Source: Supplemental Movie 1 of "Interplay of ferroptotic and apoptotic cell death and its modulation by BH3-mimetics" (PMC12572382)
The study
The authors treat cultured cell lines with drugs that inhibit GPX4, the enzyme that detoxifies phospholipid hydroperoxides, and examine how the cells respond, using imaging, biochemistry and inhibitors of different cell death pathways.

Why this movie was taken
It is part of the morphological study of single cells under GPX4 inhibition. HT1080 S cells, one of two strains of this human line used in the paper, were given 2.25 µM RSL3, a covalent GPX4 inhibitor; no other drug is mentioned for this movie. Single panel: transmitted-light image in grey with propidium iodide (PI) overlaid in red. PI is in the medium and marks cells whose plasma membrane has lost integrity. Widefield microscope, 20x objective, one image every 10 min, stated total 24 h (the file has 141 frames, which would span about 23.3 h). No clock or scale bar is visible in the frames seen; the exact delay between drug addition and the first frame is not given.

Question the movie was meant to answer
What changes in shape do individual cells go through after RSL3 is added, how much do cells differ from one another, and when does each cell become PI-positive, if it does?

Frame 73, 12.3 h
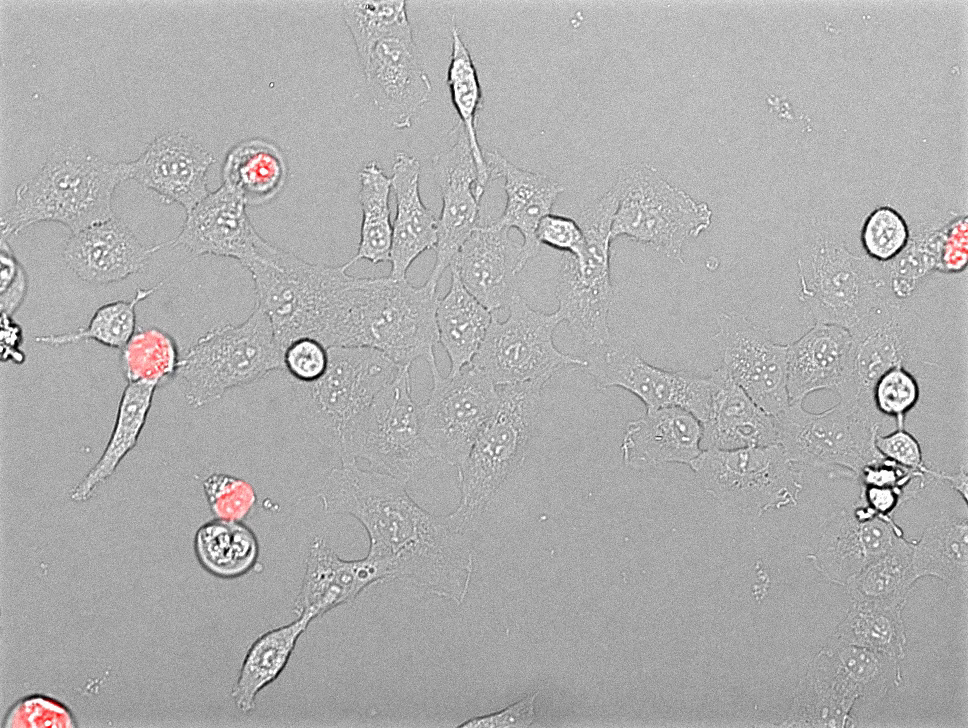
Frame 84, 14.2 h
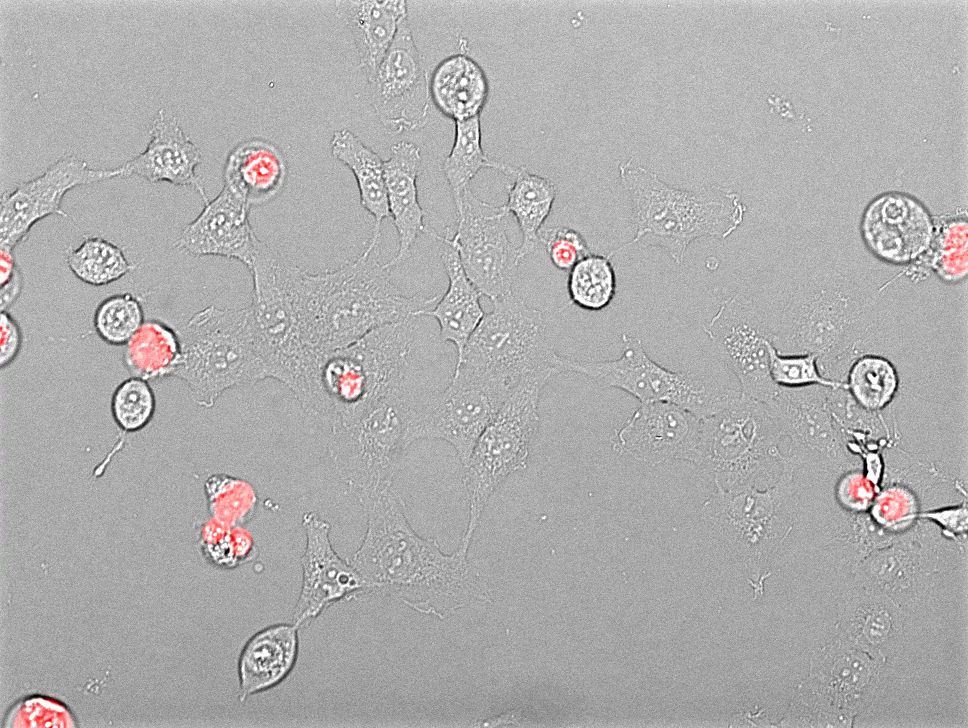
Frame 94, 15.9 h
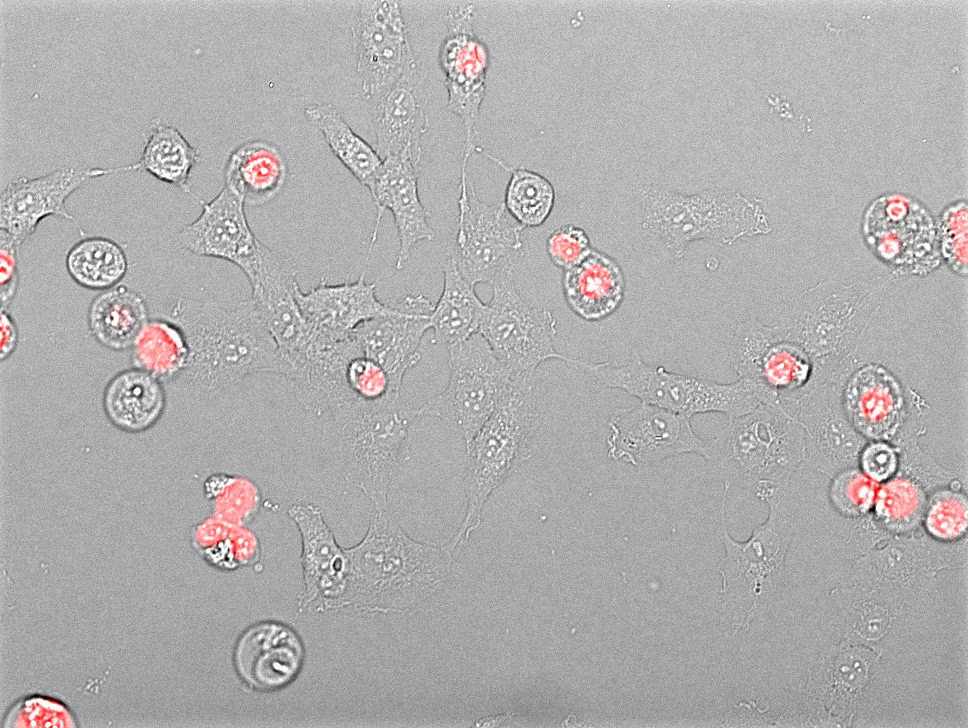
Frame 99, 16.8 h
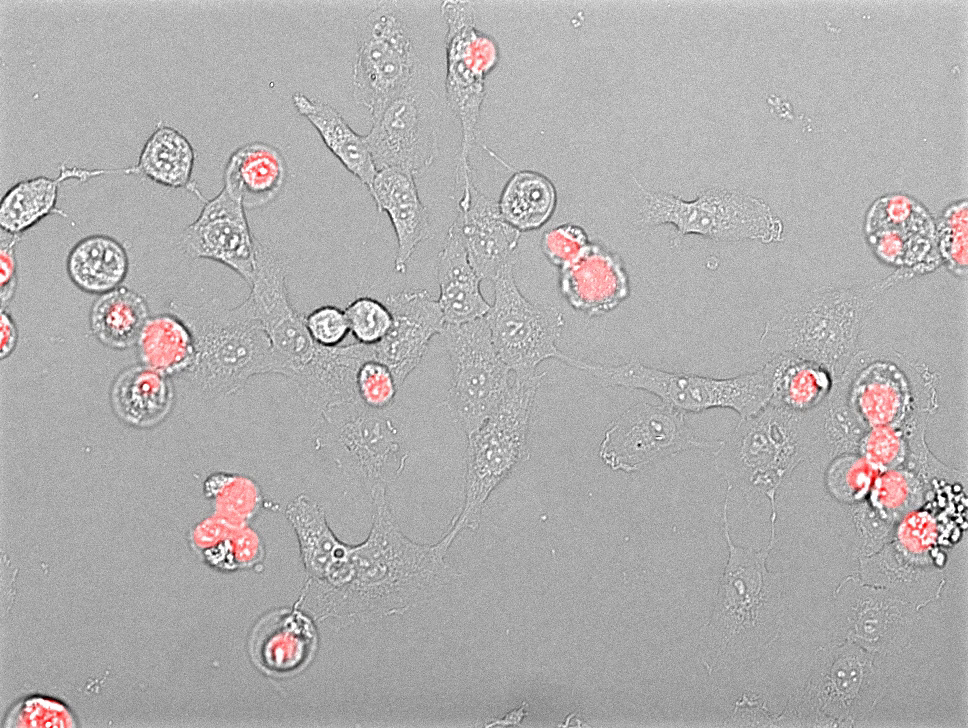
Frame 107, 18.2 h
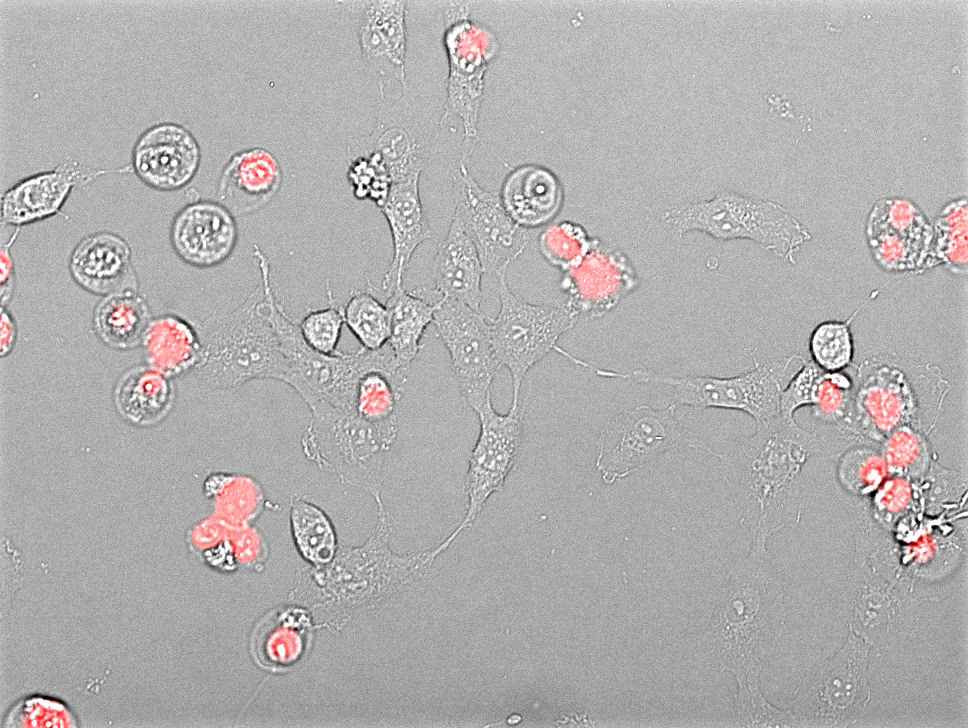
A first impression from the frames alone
Violent blebbing is withdrawn and cells re-elongate while excluding PI, then swell or round and rupture hours later. Frames: right-hand cells covered in blebs at 13.0-13.7 h become smooth spindles by 14.2-14.4 h, then round and label by 14.9 and 15.6 h. A central daughter repeats this over more than 4 h. Knowledge: bleb retraction needs a rebuilt actin cortex and ATP, and membrane repair delays ferroptosis in other cells. Inference: these cells retain cortical control after an initial failure, so blebbing marks a reversible state rather than commitment to death. The time bought differs widely (about 1 h to more than 3 h).

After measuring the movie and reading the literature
Blebs vanish hours before drug-treated cells burst
In one film of cancer cells given a GPX4 inhibitor, 8 of 10 followable bubbling cells drew their bubbles in, and 7 of those 8 later took up the death dye, after 70 to 200 minutes; none was seen to recover, and the source paper already reports such transient, caspase-dependent bubbling.

The decisive tests could not be run: nothing was added or removed when the blebs withdrew, no caspase or cytoskeleton marker was imaged, and there is no control movie. What follows rests on one field.

When GPX4 is blocked, most of these fibrosarcoma cells die by rounding and swelling, while a minority erupt in many small blebs. The first reader saw some of those blebs disappear and the cell turn smooth, exclude PI and burst later. That is correct. Of ten blebbing cells that could be followed, eight withdrew or largely withdrew their blebs and two did not. Four of the eight are complete and whole in view; the others are partial, cut by the frame edge or crowded. Five became spindles. R4 blebs at frame 74, is a spindle at 81 and labels at 88; the central cell blebs at 114, is a spindle by 121 and labels at 141. Boundary length falls from about 400 to 230 in both, while T stays at 313-426 until just before rupture; the index rises again at rounding, so it is only a guide. The gap from withdrawal to PI was 70-200 minutes in seven cells. The overlay is thresholded, so faint PI is invisible. The central cell is the right-hand daughter, not the left.

The reader's interpretation is not supported. None of the eight returned to a flat state and seven of eight became PI-positive. In the reader's favour, R4 and R5 flattened slightly for about one frame, and re-elongation is not simple collapse. But the paper's population controls point to apoptosis: caspase inhibition nearly abolishes blebbing, while with ferrostatin-1 all dying cells bleb (Fig. 1E), alongside partial cytochrome c release and caspase-3 and PARP cleavage. The simplest reading is apoptotic execution, with lysis delayed after contraction ends. That is inference for these individual cells. A microtubule network could shape the spindles, but the review's irregular cells are said not to bleb, so this stays a guess. Secondary necrosis and ferroptotic rupture cannot be separated here.

The authors already report the core: they cite this movie for 'sometimes transient' blebbing before inflation and PI uptake and discuss it as apoptosis overridden by rupture. Left as new are descriptive details: the spindle stage, the fraction that withdraws and the gap, which is looser than 'tightly coupled' suggests. Recovery from blebbing is known when stress is removed. Adding ferrostatin-1 or QVD at withdrawal, with caspase and tubulin reporters, would show whether the stage is rescuable.

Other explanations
1) Reader's view: blebbing is a reversible, uncommitted state after a repaired failure. The needed test (ferrostatin-1, QVD or washout at bleb withdrawal) cannot be run here. FOR: blebs go, cells re-elongate, PI is excluded 70-200 min (n=7), R4 and R5 briefly flatten; blebbing reverses elsewhere when stress is removed. AGAINST: 0 of 8 recover, 7 of 8 become PI+; no PI sign of a first failure (though the overlay hides weak PI); blebbing is caspase-dependent and not blocked by ferrostatin-1. About 10%. 2) Apoptotic blebbing, then ferroptotic lysis overrides it: the authors' reading. A sub-case of the best explanation; about 50% for the final lysis, not separable here from secondary necrosis. 3) Mistaken identity: excluded for the whole-view cells by consecutive frames, under 2%; weaker for Rlate. 4) Ordinary post-division blebbing: the R sisters bleb about 6 frames after division, the bottom sisters by about 7 frames, C after 15. AGAINST: they first smooth or spread; C's sister stays flat; T had no division in the frames viewed. About 5%. 5) Same behaviour in untreated cells: no control movie exists, so untested; DMSO death is near zero in Fig. 1A.

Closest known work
Nearest: PMC12572382 (source, opened): same cells and same sequence of transient blebbing, inflation, PI. Left as new: the spindle stage (5 cells), the 70-200 min gap (7 cells), the 8 of 10 fraction, all descriptive. PMC5713361 (opened, passages): apoptotic cells end round or irregular, the latter with microtubule spikes, and a microtubule network holds the membrane until secondary necrosis; genotoxic drugs, other lines, irregular cells said not to bleb. PMC4490561 (opened, passages): thin protrusions as apoptotic blebbing ceases; monocytes. PMC8167089 (opened, passages): RSL3 ferroptosis shows rounding and a single swelling bleb, ESCRT-III delays death; no withdrawal of many blebs in the passages read. PMC10329692 (opened, passages): neuronal cells recover from blebbing after ethanol removal but not after cytochrome c release; blebbing there was caspase-independent. PMC5655817 (opened, passages): recovery after blebbing when toxin is removed; most cells left in toxin die. PMC12727941 (opened, passages): RSL3 in HT-1080 first raises then dismantles cytoplasmic F-actin.

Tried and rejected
Bright-spot count failed to separate blebbing from spindle. Boundary length separates them in R4 and C but rises again at rounding. Outline segmentation failed on open spindles. The whole-field detector also flags mitotic, granular and PI+ clumped cells and was cut at frame 118. PI pattern was too variable to class cells as apoptotic. Synchronous blebbing of sisters is two pairs only, and C's sister does not bleb. 'Left-hand daughter' is a mislabel. Literature was searched by title and abstract only, 7 searches.

